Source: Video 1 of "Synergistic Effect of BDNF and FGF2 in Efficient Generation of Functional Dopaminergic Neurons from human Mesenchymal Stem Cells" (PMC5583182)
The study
The authors culture human mesenchymal stem cells (MSCs) from bone marrow, adipose tissue and dental pulp, treat them for 12 days with neuronal induction medium containing FGF2, with or without BDNF added on day 9, and compare the resulting cells, including by calcium imaging.

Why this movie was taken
It is one of nine calcium recordings (three tissue sources, each uninduced, FGF2, or FGF2+BDNF). This one shows uninduced bone-marrow MSCs, which received no induction medium. Cells were loaded with the ratiometric calcium dye Fura Red AM (10 µM) and imaged on a confocal microscope at 488 and 457 nm. A baseline was recorded, then 50 mM KCl was added to depolarise the cells. Single panel: green signal, presumably the dye, over a grey image, apparently transmitted light. The paper does not say which wavelength the green shows, so brighter green cannot be assumed to mean higher calcium. Recording is stated as 3 min; frame interval, moment of KCl addition in the file and scale are not given.

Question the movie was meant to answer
Does the dye signal in these cells change during the recording with KCl, and if so when, where and how?

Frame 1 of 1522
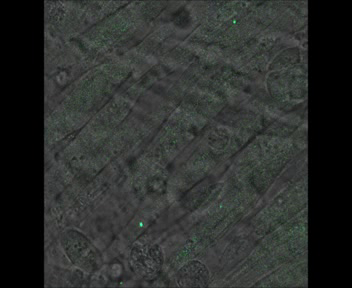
These bone-marrow MSCs form a crowded layer of long, flat cells lying largely parallel, with their borders running as dark oblique lines; several rounded or oval, granular cells lie among or on top of them, perhaps loosely attached or dying. Inside such cells, esterases normally trim Fura Red AM into a trapped calcium indicator, while membrane and ER pumps hold cytosolic calcium near 100 nM.

The experiment asks whether depolarisation disturbs that balance. Raising external potassium to 50 mM should make the membrane potential less negative, which opens voltage-gated calcium channels in excitable cells. Undifferentiated MSCs generally express few of these, though L-type currents have been reported in some, so a weak or patchy response is plausible. Calcium could also come from internal stores.

The layer is presumably at baseline now. Dye signal is faint and grainy across the elongated cell bodies, uneven between neighbours and somewhat stronger in a few, which may reflect loading or cell thickness as much as calcium. The few intense specks are probably dye aggregates, debris or dye trapped in compartments. Because calcium binding lowers Fura Red emission excited at 488 nm, and the displayed wavelength is unknown, this single frame cannot give a calcium level; it sets the reference for later change.

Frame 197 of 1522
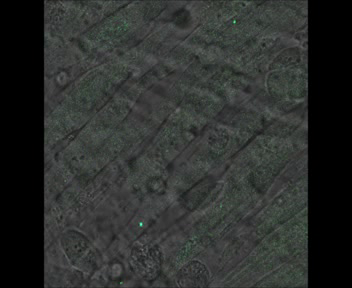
The layer appears to hold a steady resting state: no cell brightens or dims lastingly, and no wave passes between neighbours. The dye grain flickers from frame to frame by about as much as it differs between the start and end of this interval, so its slightly softer look now is not a response. If calcium is stable, leak into the cytosol is being matched by the membrane and ER pumps, though small changes could be lost in such a dim signal.

In other work, human bone-marrow MSCs often show spontaneous, store-driven calcium oscillations, typically over minutes. None is visible here, but this is only about an eighth of the recording, probably too short to exclude them.

The same few cells stay stronger than their neighbours, which favours lasting differences in dye loading, thickness or compartment over transient calcium signals. Cell borders and the rounded cells also keep their shape and place. Nothing yet shows whether KCl has arrived.

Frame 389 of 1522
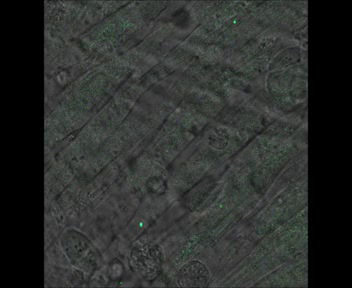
The layer remains at rest: no cell shows a sustained rise or fall in dye signal, and no change spreads between neighbours. The slightly stronger grain in a few elongated cells now is within the flicker seen throughout the interval. If KCl had already reached these cells and opened many calcium channels, a shift within seconds across the responding cell bodies would be expected. Its absence fits either a continuing baseline or cells with too few such channels, and the movie cannot yet separate the two.

The strongest cell signal stays in the same coarse, punctate patches, notably in one narrow cell beside the rounded granular ones. This pattern suggests that some dye sits in organelles, perhaps lysosomes or mitochondria, where it would report cytosolic calcium poorly and could mask a small response. The bright specks also hold their positions, so they are probably attached or trapped rather than drifting. Cell outlines show no contraction or rounding.

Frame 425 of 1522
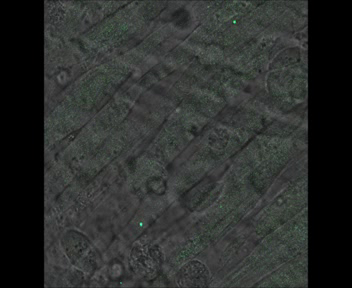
The layer did not visibly change: the long cells keep the same faint dye signal, and no rise or fall lasts or passes from one cell to its neighbour. The weaker dye grain now seen in some cells, including the narrow punctate one beside the rounded granular cells, comes and goes across the interval, so it is not a calcium event.

If the 3 min recording is spread evenly over the file, only about 4 s have passed. That is long enough to catch the onset of a strong, synchronous entry through voltage-gated channels, but too short to judge slow store release or the minute-scale oscillations known from other work. The cells are therefore probably still holding resting calcium, either before KCl or without a detectable response to it. Their unchanged borders also give no sign of contraction, swelling or disturbance by added solution, although a gentle addition might leave no visible trace.

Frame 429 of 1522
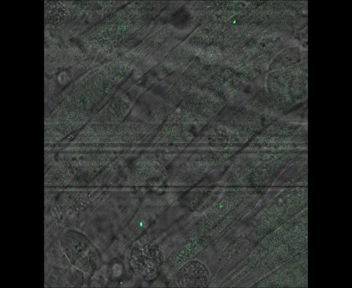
The bath around the cells was probably just disturbed, and this may be the moment KCl was added. Straight bands cut across the whole field regardless of cell borders, so they are not a calcium wave; in a line-scanned image they mean something briefly upset the light path or dish while those lines were recorded. Cell edges are also shaded differently, as if the liquid surface or focus shifted. A pipette entering or fluid being added would do this, but so would a knock to the stage. With even timing this is about 50 s in, plausible for the end of a baseline.

The MSCs themselves show no clear response: dye grain stays within its earlier flicker, and the long cells and rounded cells keep their positions. Only about half a second has passed, so potassium may not yet have mixed down to the membranes. If it has been added, entry through voltage-gated channels should appear within the next seconds; any focus shift could imitate a small change.

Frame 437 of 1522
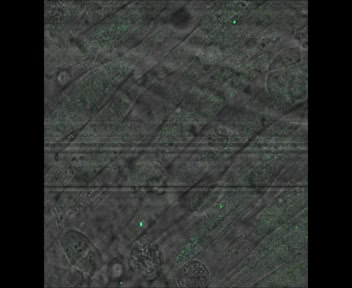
The cells give no new information here, because this stretch probably shows a single scan held on screen. The bands keep the same lines and shading throughout; a fresh disturbance would hardly strike the same lines again. The long cells, the granular rounded cells and the dark borders between them are also unchanged. The dye grain softens slightly across many cells at once, which fits video compression better than a synchronous fall in signal.

This corrects my last note: the lack of response after the disturbance was not evidence about the cells, since they may not have been imaged again yet. The earlier flicker may likewise be partly compression. With even timing, scans would be at least about 1 s apart, so a brief calcium spike could fall between them, while a lasting rise from channel entry or store release should still be caught. Whether KCl has reached the membranes remains open until the next scan.

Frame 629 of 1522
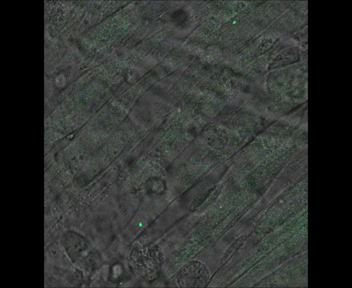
The MSCs begin to draw in and brighten together, their first lasting change. The flat layer's narrow oval cell and its neighbour pull away from each other, clearer space opens around a spindle-shaped body between the long cells, and the large oval cell at the layer's edge loses about 7% of its width. Opposed edges cannot move apart by simple sideways drift, so some real narrowing is likely, although a focus change may add to it.

New scans are free of bands, but the transmitted light stays about 7% brighter than before, as if the liquid surface had changed for good; this makes an addition to the bath more likely than a knock. No prompt, layer-wide rise follows. The central cell and a few neighbours first dim by perhaps 5–10%, barely beyond baseline drift. From about 14–17 s after the disturbance, with even timing, signal climbs: by roughly a third in the central cell, the broad cell in line with the punctate narrow one and the long parallel cells beyond it, but by only 7–15% on the far side of the layer.

If concentrated KCl was added, water would leave the cells, and crowding the same dye into less volume could start such a rise. Slow calcium change or contraction remains possible, and the unknown wavelength hides its direction.

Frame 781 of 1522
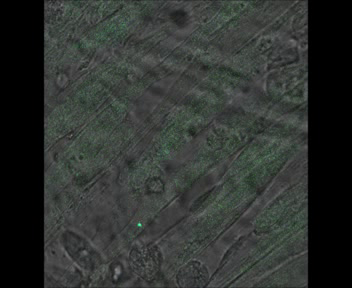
Most well-loaded MSCs now brighten strongly as the layer goes on narrowing. Signal rises about 1.6-fold in the broad cell in line with the punctate one, nearly 2-fold in the central cell and 1.5- to 1.8-fold in the broad cells on the far side. Averaged over the whole layer it climbs by more than a quarter, so this is more than dye being redistributed. The order is graded: cells near the spindle-shaped body pass halfway about 10 s before those on the far side. No stepwise passage from cell to neighbour is resolved, so uneven mixing of added solution fits better than signalling between cells, though a tilting focal plane could also give an order.

Clear strips widen between the cells, and the edge oval is now about 15% narrower than at baseline. Water loss or contraction would do this and would make the remaining cell body denser and perhaps thicker in the optical section.

The picture is not uniform. The long parallel cells peak early and then fall back, the punctate cell loses its coarse patches, and one bright speck fades while another stays intense. Those losses fit parts of the layer leaving the focal plane, so height changes or drift contribute. With even timing this ends about 42 s after the disturbance. Cell-specific calcium change could be mixed in but cannot be separated from shape and focus.

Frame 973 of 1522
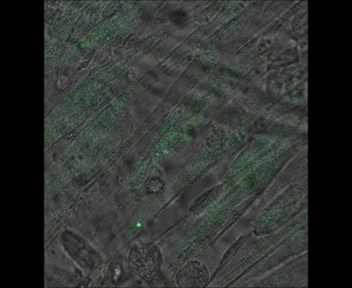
The MSCs approach a new plateau, narrower than at baseline and, in most well-loaded cells, much brighter. Signal still gains about 10% in the central cell and nearly 20% in the broad cells on the far side, while the broad cell in line with the punctate one has already levelled off. Late gain in the cells that started last fits one slow process reaching its end at different times, and not a fresh calcium surge. Poorly stained cells stay dark.

The long parallel cells near the edge keep fading instead of recovering, and the edge oval shrinks a little further, to about 20% below its starting width, as its rim grows crisper. The optical plane therefore shows no sign of shifting back: shape and signal move steadily the same way and slow down together.

Coarse grains in the central cell strengthen early and then only flicker; they probably mark dye held in organelles, while the smoother signal around them is more likely cytosolic. With even timing, about 65 s have passed since the disturbance. A shape change that takes tens of seconds to finish suits water loss or slow actomyosin contraction better than voltage-gated entry, which should start within seconds. A small calcium rise quickly cleared by pumps could still have been missed.

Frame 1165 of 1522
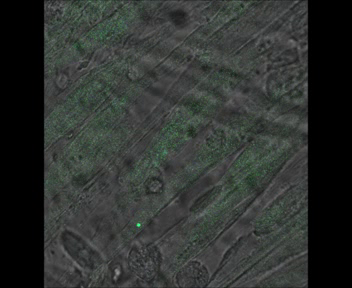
The MSCs hold their new state: well-loaded cells stay within about 5% of their raised dye signal, and no change passes between neighbours. The narrowed cells keep their outlines too, and the strips between them neither widen nor close. Cells that lose water often take ions back up and regain volume over minutes; none of that recovery is visible in these roughly 23 s.

The central cell remains more than twice as bright as at baseline, so this steadiness is not a return to rest. It may be a lasting change in cell volume, thickness or height, a sustained calcium shift, or a mixture; the unknown wavelength prevents a choice. The lack of a clear decline suggests little bleaching or dye leakage over this time.

With even timing, the interval ends about 87 s after the disturbance. Shape and focus are now steady, so this is a cleaner test for calcium transients than the preceding stretches. No oscillation like those known from other MSC work is seen, though slow ones could still be missed.

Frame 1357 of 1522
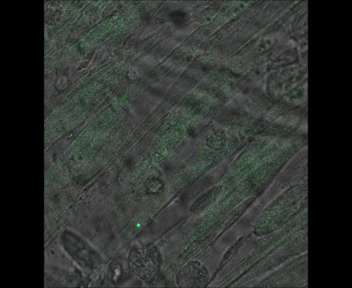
The MSCs keep their raised dye pattern and narrowed shape through a further 23 s or so, with no lasting rise or fall and no front crossing between neighbours. Grain briefly softens across many cells at once midway, but the average signal stays within about 3%, so this is compression and not a shared calcium transient. Cell edges hold their places, which suggests that whatever drew the cells in has reached balance, with no visible regain of volume.

The coarse grains in the central cell reappear in the same cluster after each softening, which supports dye held in relatively immobile organelles. The rounded granular cells beside the punctate one still show almost no dye signal: they may have lost the esterase activity or membrane integrity needed to trap it, or simply lie outside the confocal plane.

With even timing, this is about 110 s after the disturbance. If that was KCl, a large delayed store release is also becoming less likely, though weak or brief signals remain undetectable.

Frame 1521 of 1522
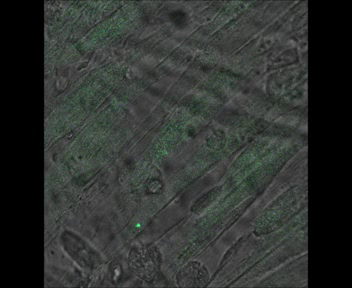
The MSCs end the recording in the same raised, narrowed state: over about 19 s no cell rises or falls lastingly, no front passes between neighbours, and cell edges hold their places. The central cell's grains and the long cells beside it only flicker.

Across the whole movie, with even timing, about 130 s followed the disturbance. These uninduced cells gave no fast, synchronous response of the kind expected from abundant voltage-gated calcium channels, and no oscillation. That fits patch-clamp work finding functional L-type channels in only about 15% of undifferentiated human bone-marrow MSCs (PMC6669004).

They did respond to something, however. After a lag, most well-loaded cells became 1.7 to 2.8 times as bright over tens of seconds, while the layer drew in and the edge oval lost about 20% of its width. Neither change reversed. Osmotic water loss from added KCl is a strong candidate: other adherent cells shrink over about two minutes in hypertonic medium (PMC10579240). A fifth less width alone would concentrate dye by only about a quarter, so thickness, focus or calcium must add to the rise. Separate 488 and 457 nm traces per cell, a marked KCl time, osmolarity-matched KCl and an ionophore control would separate these.

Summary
Bone-marrow MSCs hold resting calcium low by balancing leak against membrane and ER pumps. High potassium should raise it quickly only if depolarisation opens enough voltage-gated channels. Times assume the 3 min recording is spread evenly over the file, which gives about one scan per second.

For about 50 s (frames 1–425), the crowded, parallel cells kept a faint, grainy Fura Red signal with no lasting change. Bands then crossed the whole field (frame 429) and transmitted light stayed about 7% brighter afterwards, probably marking KCl addition. No prompt, shared rise followed.

From about 65–68 s (frames 550–575), signal climbed in most well-loaded cells, first in those near the spindle-shaped body and about 10 s later on the far side. It reached 1.7 to 2.8 times baseline by about 105–112 s (frames 890–950). Over the same period the cells drew in: gaps opened and the edge oval lost about 20% of its width. Some long cells near the edge brightened briefly and then faded, and a speck vanished, so height or focus also changed. The new state then held to 180 s (frame 1521), without waves or oscillations.

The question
Yes for the dye signal; not shown for calcium. Signal is nearly steady from frame 1 to 425, rises after the disturbance with a lag of about 14–17 s, passes halfway between frames 637 and 730 in different cells, and stays near its plateau to frame 1521. The gain is largest in the central cell and clear in the broad cells on both sides of it; poorly stained cells stay dark.

No synchronous jump or cell-to-cell front is visible, which argues against strong, prompt channel-driven entry if KCl arrived at frame 429. The slow rise accompanies narrowing, so water loss, thickening, focus change and calcium are mixed. The unknown wavelength leaves the direction of any calcium change open.

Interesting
1. The layer contracts as it brightens. Opposed cell edges move apart, and in the same study's uninduced adipose and dental-pulp recordings, cells lying on open ground also narrow, by about 15–23%, mostly after a similar disturbance. Moderate to high confidence that narrowing is real; its cause is unproven. Osmotic shrinkage from added KCl is a leading explanation, actomyosin contraction another. Osmolarity-matched KCl, a sucrose control and z-stacks would test it.

2. The rise begins on one side of the layer and reaches the other about 10 s later. Solution mixing across the dish could set this order; a tilting focal plane or a slow signal between cells are alternatives. Moderate confidence in the order, low in the cause; controlled perfusion with a tracer and gap-junction block would test it.

3. The central cell and a few neighbours dim by perhaps 5–10% about 8–14 s after the disturbance, before they brighten. If the display shows 488 nm emission, this would be the direction expected for a small calcium rise, but it barely exceeds baseline drift. Low confidence; per-cell 488/457 ratios would test it.

